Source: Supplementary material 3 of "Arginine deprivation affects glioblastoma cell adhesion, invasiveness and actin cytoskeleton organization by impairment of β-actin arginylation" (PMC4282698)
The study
The authors culture human glioblastoma cell lines in complete medium, in medium lacking arginine, or in medium lacking lysine (a control for loss of another positively charged essential amino acid), and examine cell shape, movement, adhesion and the actin cytoskeleton. In some experiments the missing amino acid is added back.

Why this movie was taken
It appears to be one of the time-lapse movies cited where the authors discuss cell shape during arginine withdrawal and re-supplementation. The file has no descriptive caption, so the exact medium, and whether or when it was changed, is not certain. The cells are probably U251 glioblastoma cells. It is a single greyscale transmitted-light view with no fluorescent marker. The printed clock runs from 0 to 66,605 s (about 18.5 h) over 75 frames, about 15 min apart. Scale bar 50 µm.

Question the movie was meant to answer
Do the shape, the cell edges and the movement of glioblastoma cells change over hours when arginine supply is altered, and if so how and when?

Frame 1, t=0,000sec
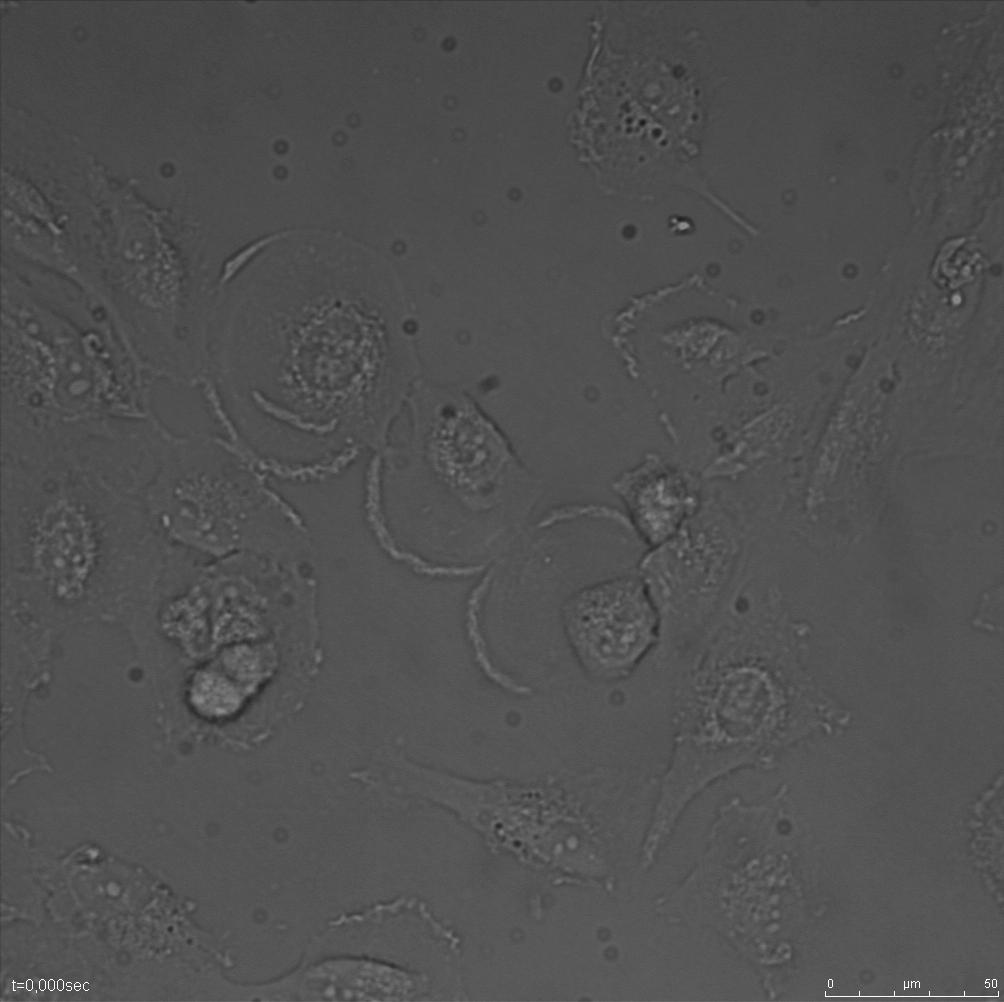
These are probably U251 glioblastoma cells, crawling singly or in loose contact on a flat substrate. Such cells normally advance by Arp2/3-driven actin assembly, which pushes out a thin lamellipodium. Adhesions anchor it, and where the edge fails to stick it lifts and folds back as a ruffle, while myosin contraction pulls in the rear. Arginine could affect this machinery through protein synthesis, mTORC1 signalling or, as known from other cells, arginylation of β-actin, which supports lamellipodia. The experiment asks whether altered arginine supply changes cell edges, shape and movement over hours.

At the start, most cells are well spread and several are clearly polarised. Near the centre, fan-shaped cells hold their nucleus and granular organelles toward one side, behind a broad, organelle-poor lamella rimmed by a thick, ruffled crescent. A neighbouring disc-shaped cell also carries a curved fold inside its margin, probably a dorsal ruffle. Other cells are elongated with tapering tails, so adhesion and contraction appear intact. A few compact, thicker cells sit in a cluster; they could be recent daughters or weakly attached cells. Actin-driven protrusion therefore looks active, but one frame cannot show movement, nor whether the medium already lacks arginine.

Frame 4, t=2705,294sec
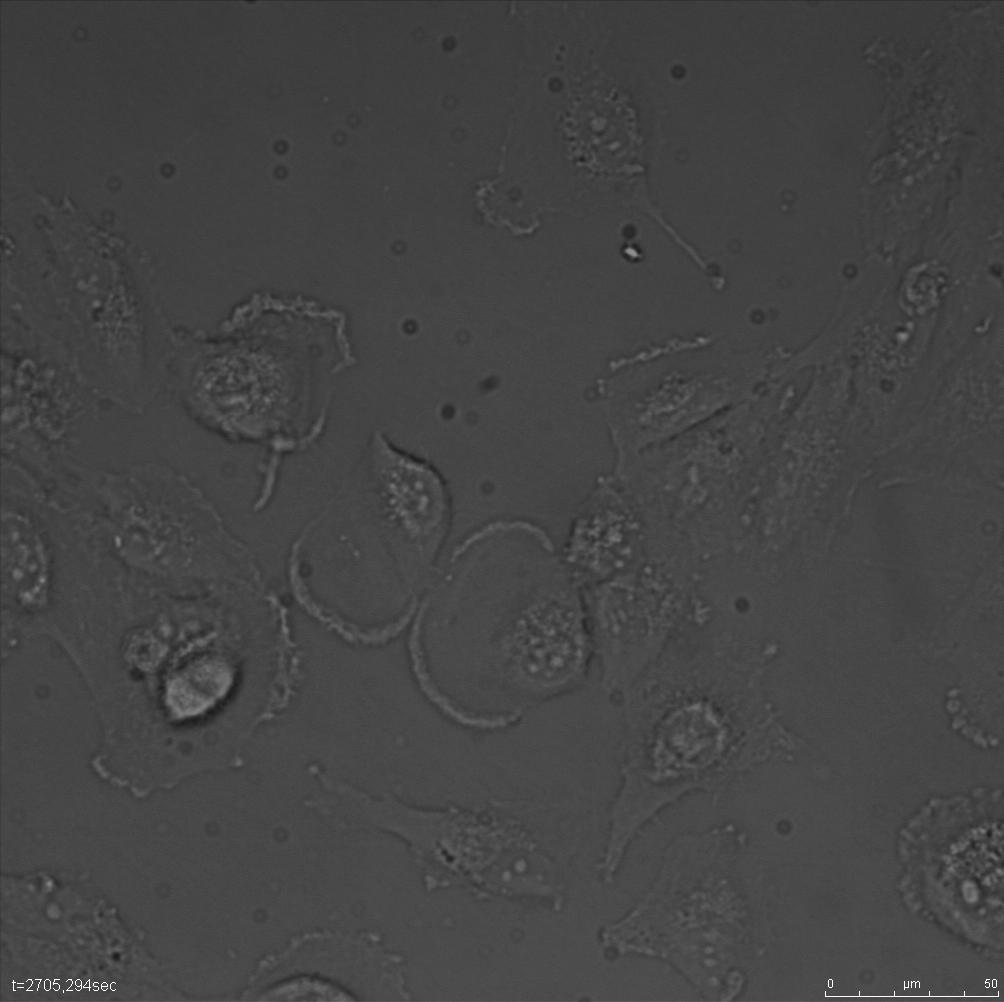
The cells are remodelling their edges within minutes while most bodies travel little. Nearly all cells shift together, as stage drift would produce, so only movement relative to neighbours counts. By that measure the two central fan-shaped cells advance only a few micrometres, yet they keep their polarity and rebuild their ruffled crescents, probably by continued actin assembly at an edge that repeatedly lifts and re-adheres.

The disc-shaped cell changes most. Its broad lamella collapses between about 15 and 30 min and its body thickens, probably as adhesions release under myosin tension. By 45 min it has raised a new ruffled edge on the opposite side, and its former front has shrunk to a narrow process. A compact cell beside the fan cells flattens, so spreading continues elsewhere, while the paired cells in the cluster stay thick, so recent daughters look less likely, though not excluded.

Collapse and recovery are not synchronous across cells, so nothing here yet points to a shared arginine effect.

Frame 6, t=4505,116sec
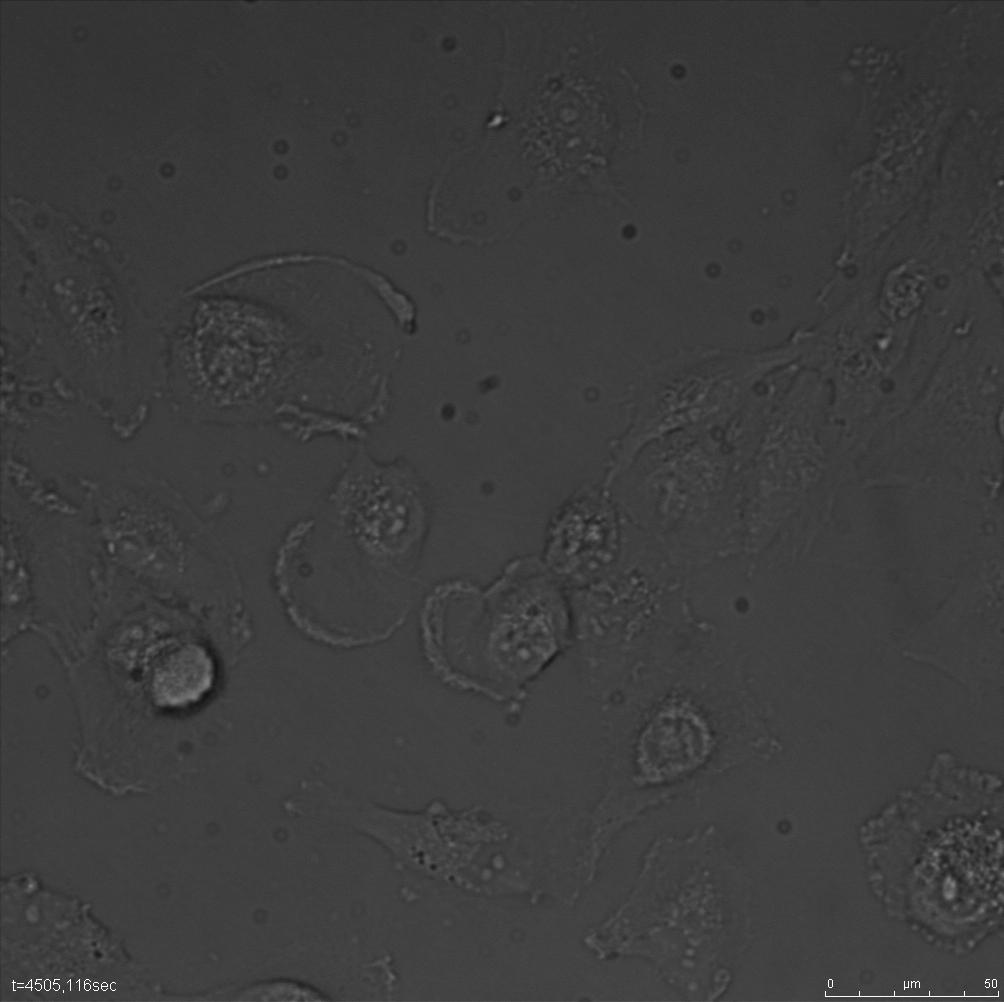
The cells are cycling between lamella collapse and re-extension, each on its own schedule. The disc-shaped cell spreads its new ruffled edge into a broad lamella within about 15 min. By the current frame that front carries thick folds, and the narrow process left from its old front is gone, probably retracted.

The left fan cell loses nearly its whole lamella by 60 min, then rebuilds it on the same side by 75 min. Its front-rear axis therefore outlasts the protrusion, perhaps through persistent local Rac signalling or organelle position. Its right neighbour narrows and becomes notched, so its front is partly withdrawing. The uppermost cell completes a crawling step: its front extends while its long tail retracts.

Recovery this fast probably reuses existing actin and adhesion proteins rather than waiting for new synthesis. The fan cells' fronts are less stable than they first seemed, but opposite changes in neighbours still argue against a synchronous response to arginine. One thick cluster cell looks rounder, without visible division.

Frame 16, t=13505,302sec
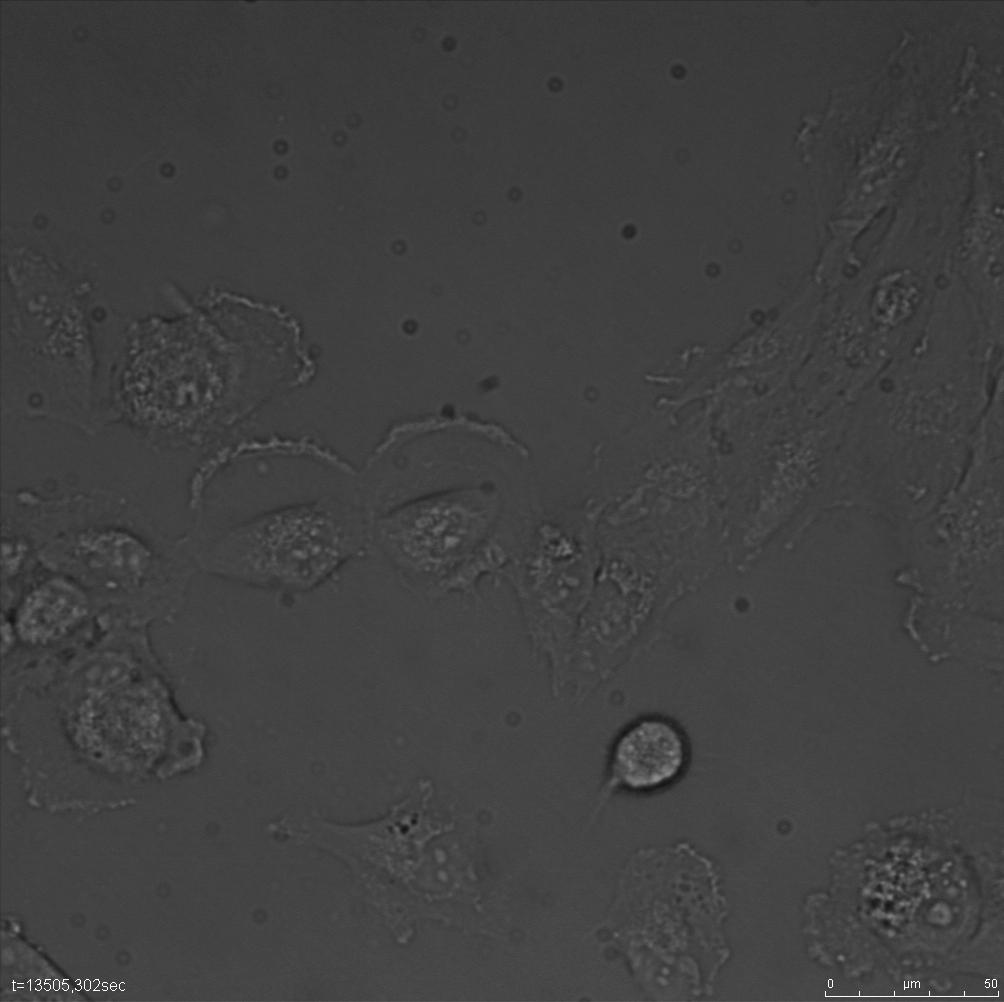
The cells still protrude strongly, but they now change direction, and contact seems to steer at least one of them. The left fan cell loses its lamella by 120 min, then regrows toward its left neighbour. Where they meet, its ruffled rim splits into upper and lower crescents, and by 225 min only the upper one remains. This fits contact inhibition of locomotion, with the two lobes probably competing for Rac activity and actin. The right fan cell also collapses near 150 min and turns its front the same way, so the persistent axis noted earlier lasts only an hour or two. The disc-shaped cell keeps replacing its fronts in new directions, and the uppermost cell draws in to an angular body with thin trailing fibres and crawls out of view.

A spread, tailed cell below them contracts by 195 min and becomes a sphere by 225 min, still tethered by a thin fibre. Mitotic rounding is likely, but detachment or death remains possible. The domed cluster cell sits within a ring-like fold of its neighbour from about 120 to 180 min, as overlap or partial enclosure would produce. It loses its dome by 225 min as a small ruffled flap opens at its outer edge, so flattening looks likelier than complete uptake. No shared loss of lamellae suggests an arginine effect yet.

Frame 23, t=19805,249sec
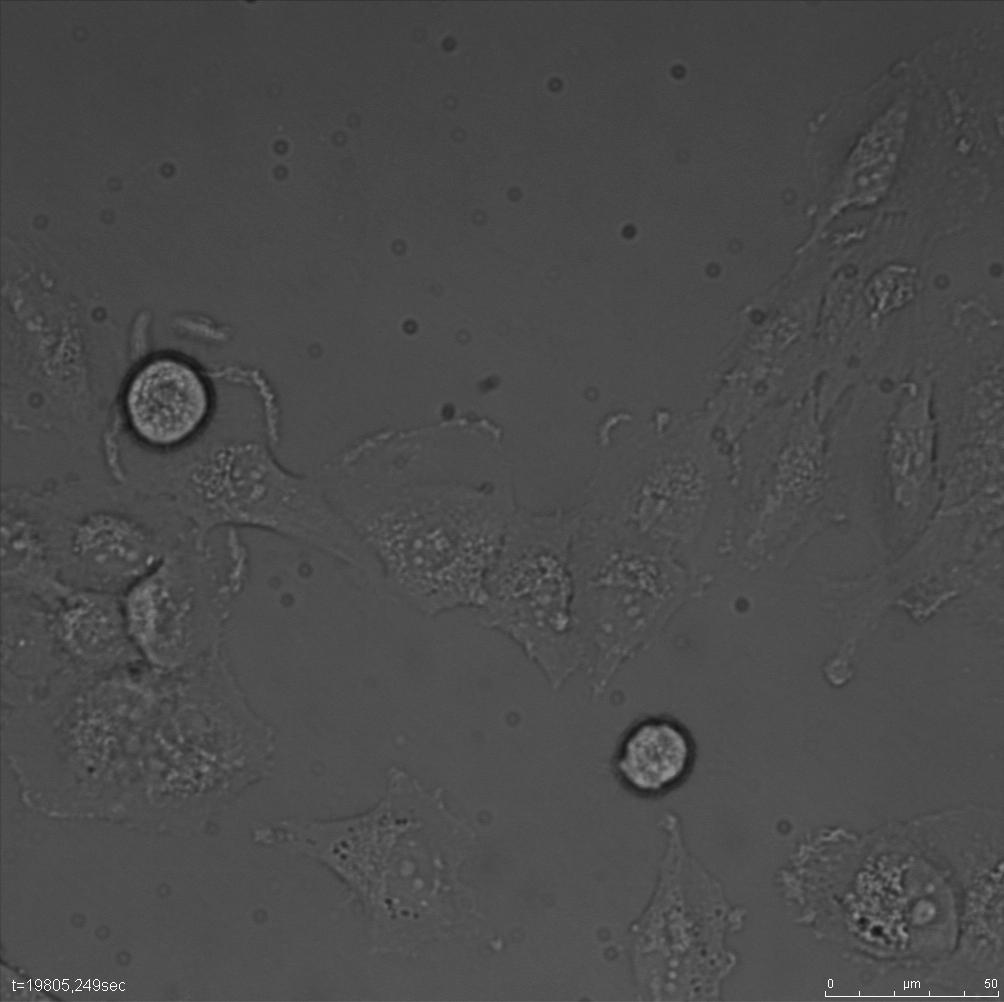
The disc-shaped cell has abandoned its spread, migrating form, while its neighbours keep crawling. It still has a broad lamella at 240 min, loses it by 255 min, is thick and nearly round by 270 min and is a sphere by 300 min, probably through adhesion loss and cortical myosin contraction. Mitotic rounding is plausible, but no division is visible. The first sphere has stayed round for at least 105 min, has lost its visible tether and is now uneven, so ordinary mitosis looks less likely for it than before; arrest, detachment or death are alternatives.

The left fan cell rebuilds its front toward the newly rounding cell, and its nucleus advances about 25 µm. Its ruffled lamella now flanks the sphere, apparently spreading under or around it onto vacated substrate. The right fan cell grows opposing fronts at 255 min, collapses to a narrow wedge at 285 min, raises crescents again by 300 min and by 330 min keeps only a thin upper one, again suggesting competition between protrusions. The cluster cell that had lost its dome is respread with its neighbour by 255 min, two nuclei side by side behind one long ruffled rim, so flattening rather than uptake explains its change. Another compact cluster cell spreads a lamella and draws it in again. Rounding remains selective, so a shared arginine response is still not evident.

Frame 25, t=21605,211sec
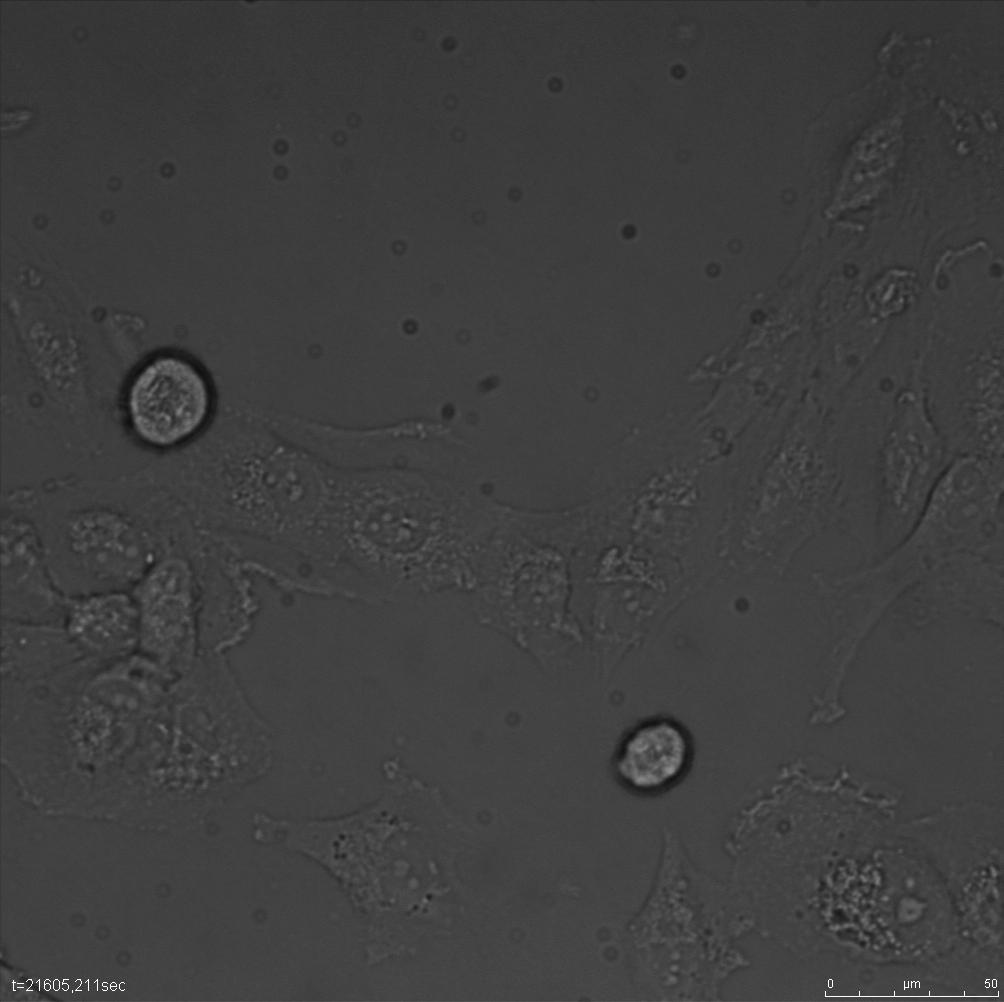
The two fan cells are switching fronts and pulling into closer contact, so protrusion is still fast but does not yet produce lasting migration. The left fan cell extends its ruffled lamella beside the upper sphere by 345 min. By 360 min that rim has lost its crescent form, and the nucleus has moved roughly 12 µm toward the right fan cell. The right cell's upper crescent meanwhile shrinks, while a new ruffled edge appears on its lower side and reaches beneath its neighbour. Local actin assembly probably moves there as the old front withdraws; their overlap makes ownership of the thin strip above them uncertain.

A cluster cell grows a small ruffle into a lamella facing free substrate, and the granule-rich cell at lower right spreads a broad ruffled fan.

The upper sphere is now slightly oval after at least 60 min, and the lower one remains round past 135 min. Neither shows a furrow, so mitosis stays unproven. Vigorous lamellae elsewhere still argue against a shared loss of protrusion.

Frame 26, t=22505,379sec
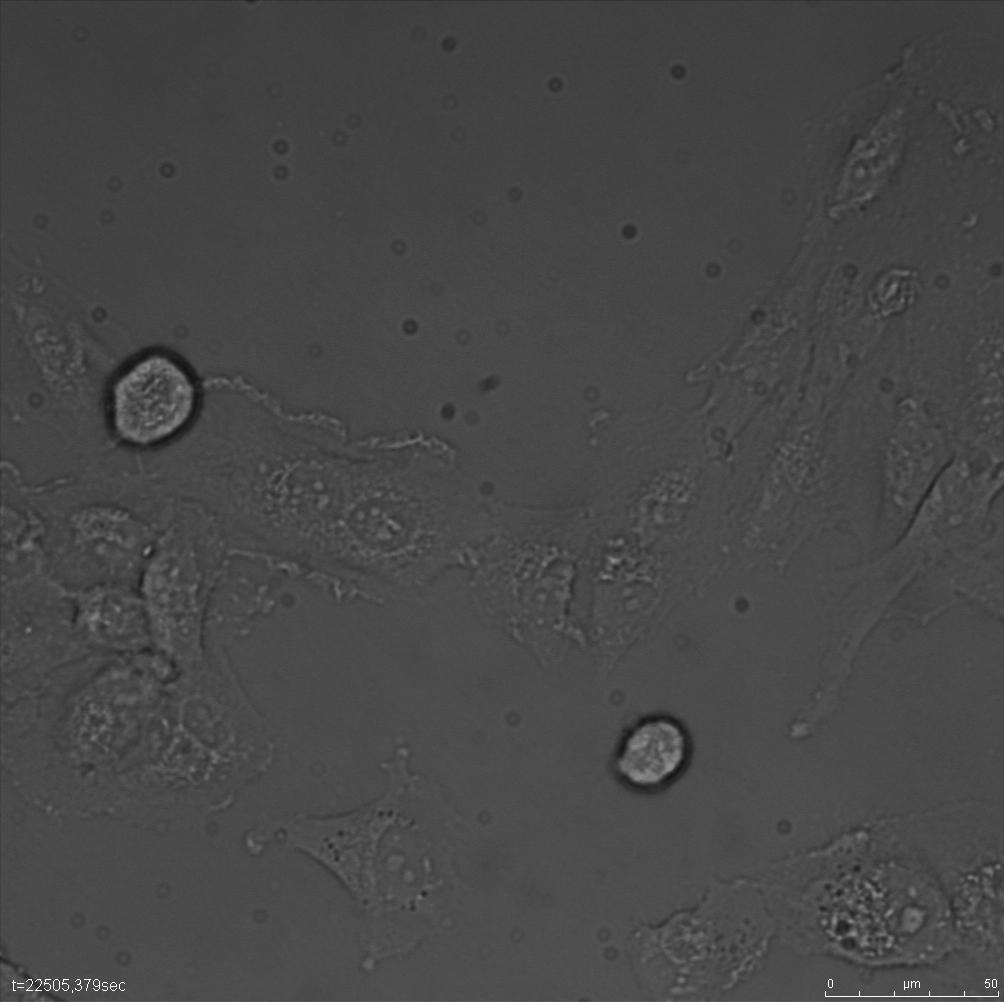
The two fan cells are moving protrusion to their upper, free-facing side while their bodies crowd together. Their nuclei close from roughly 36 to 25 µm apart, and a ruffled margin now runs from the upper sphere across both cells, where only a smooth rim and thin strip were before. Actin assembly has probably restarted along this edge, perhaps because contact suppresses protrusion between the cells, though ownership of each segment is uncertain.

Elsewhere lamellae collapse: the granule-rich cell loses its broad fan within 15 min, and the cluster cell's front beside the fan cells largely withdraws. Meanwhile the neighbour of the granule-rich cell retracts its pointed process and broadens, so local adhesion turnover and contraction still explain this better than a shared arginine effect.

The upper sphere turns angular and shows short fibres at its base, probably retraction fibres. It therefore seems still anchored, which suits mitosis but does not prove it, as no furrow appears. The lower sphere is unchanged.

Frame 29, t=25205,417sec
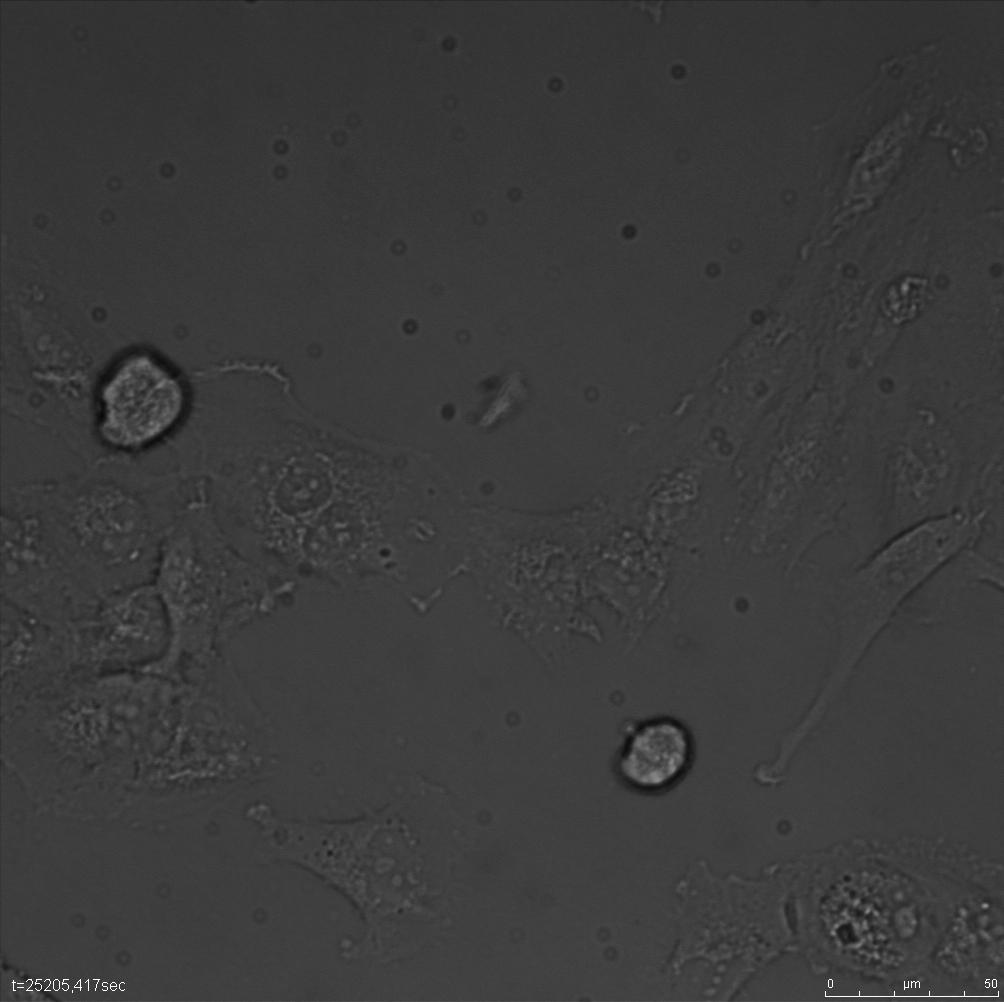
The fan cells are losing protrusion along both free margins while their bodies merge into one mass, so the upward shift noted earlier did not hold; their lower margin was also ruffled then. By 390 min their nuclei lie about 17 µm apart, centre to centre, inside one shared halo of granular organelles, and no cell border is clear around either one. That could be cell-cell fusion; tight overlap remains the alternative, because no membrane or cytoplasmic marker reports mixing. The lower edge advances by 390 min, shrinks by 405 min and is gone by 420 min, leaving a small tuft and a narrow pointed process, probably where adhesions outlasted the retreating lamella. The upper ruffle survives only beside the sphere.

The spindle-shaped cell at right narrows its body and extends its long process steadily, about 16 µm in 45 min, so polarised growth continues without a broad lamella.

The upper sphere becomes lobed and notched after two hours of rounding. An early furrow or a cortical bleb would both fit; no separate daughters are visible. The lower sphere stays round. The losses remain local, so an arginine effect is unproven.

